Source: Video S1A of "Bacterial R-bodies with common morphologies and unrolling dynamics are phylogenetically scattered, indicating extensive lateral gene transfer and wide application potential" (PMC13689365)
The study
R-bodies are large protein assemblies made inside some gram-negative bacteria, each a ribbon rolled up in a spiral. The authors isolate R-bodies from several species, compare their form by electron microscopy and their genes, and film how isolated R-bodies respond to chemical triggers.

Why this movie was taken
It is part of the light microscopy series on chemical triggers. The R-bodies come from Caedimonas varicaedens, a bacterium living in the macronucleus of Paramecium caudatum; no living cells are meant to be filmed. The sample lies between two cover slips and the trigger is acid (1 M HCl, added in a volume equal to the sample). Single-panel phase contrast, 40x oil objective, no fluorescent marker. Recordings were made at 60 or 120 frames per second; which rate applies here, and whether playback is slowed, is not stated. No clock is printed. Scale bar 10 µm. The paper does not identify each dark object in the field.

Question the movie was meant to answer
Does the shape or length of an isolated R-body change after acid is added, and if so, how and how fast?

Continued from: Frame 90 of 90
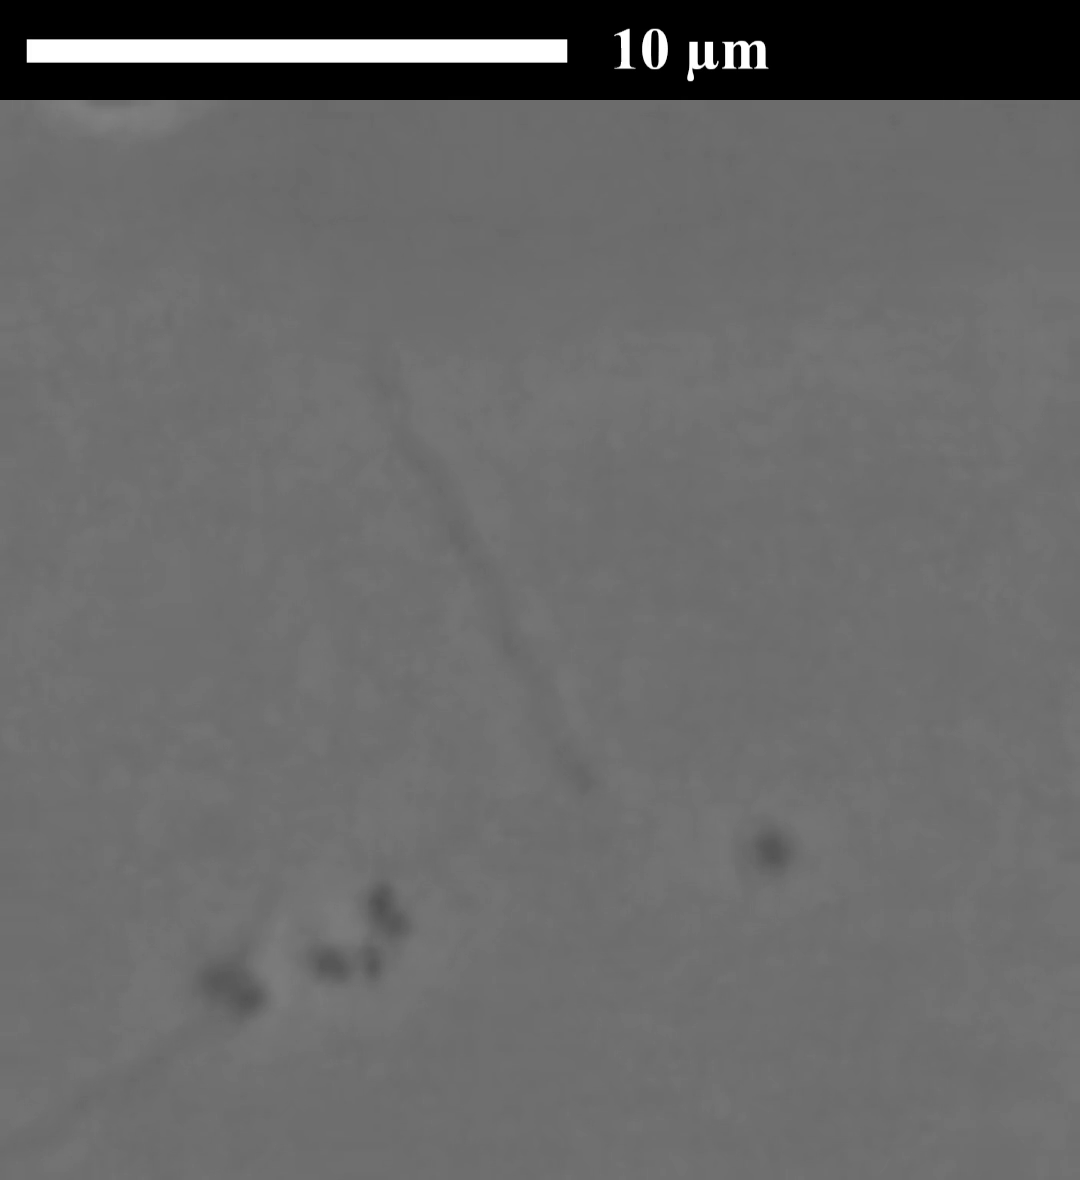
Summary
An R-body is a wound ribbon of Reb proteins. From work on relatives, acid is thought to protonate these proteins and favour another conformation, so strain stored in the coil drives extension without ATP. Here a compact coil about 0.8 µm across stayed rolled at first, then showed a faint extension of about 2 µm at frames 24 to 25. It lengthened unevenly: slowly to about 2.7 µm at frame 32, then in strokes to about 3.2 µm at frame 33, 4 µm by frame 36 and 4.8 µm by frame 43, with the dense core pushed away from the tip. After little further gain, the core paled at frame 52, collapsed at frame 53, and its last dense part was drawn into a thin thread by about frame 58. The thread was traceable for about 7 µm at frame 62 and about 9 µm from frame 65, then held to frame 90 without recoiling; the late gain is probably better visibility, because focus shifted then. If each frame is one recorded frame, first extension to core collapse took roughly 0.25 to 0.5 s, and the whole movie 0.75 to 1.5 s. The picture refresh recurs every seven and a half frames, which suggests that recorded frames were dropped, so these times may be too short by about half or more.

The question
The movie answers partly. The shape and length of one presumed R-body clearly change: a rolled particle (frame 1) becomes a core with an extension (frames 33 and 43), then a thread about 9 µm long, roughly ten times the coil's width (frames 62 and 90). Most visible lengthening falls between frames 24 and 58, probably within about a second at most unless playback is slowed. The true speed is uncertain because the frame rate and playback are not stated. The delay after acid is unknown, since its arrival is not seen. Without an untreated control acid is only the likely cause, and the same study's alkali recordings show R-bodies of this species opening to about 9 to 11 µm in base, so the trigger is not specific to acid. Inner-turn or outer-turn release is not settled. Nor is reversibility, although type 51 R-bodies of Caedibacter unroll below pH 6.5 and reroll above pH 7 (PMC3583457).

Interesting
First, the core loses only about 30% of its darkness during the strokes of frames 32 to 37 and then stays nearly constant while the extension reaches 5 µm. It then loses more than three quarters of the rest between frames 51 and 55. Inner turns may leave first, with an outer shell opening last. Confidence is low to moderate, because tilt also changes the core's look. Electron microscopy of half-unrolled coils, or labelling one ribbon end, would test this.

Second, extension comes in strokes and pauses, with sideways swings; after the collapse the tube turns about 30° in one direction by frame 64, then stops. Groups of turns may switch cooperatively against drag or glass contact, and bending strain may relax at the end. Confidence is moderate for uneven motion but low for the cause, as dropped or compressed frames could distort the rhythm. Uncompressed high-speed films at several pH values and viscosities would help.

Third, only one particle is seen to respond. The neighbour stays compact, although in one alkali recording all three round particles open. The thread beside the largest grain is not a later response: a very weak trace already lies there in the average of frames 1 to 40, and it sharpens in place from about frame 58 as the neighbour blurs. It is probably an R-body extended beforehand that comes into focus; confidence is moderate. Antibody labelling against Reb proteins, focus control and controlled acid flow would identify the particles and time each response.

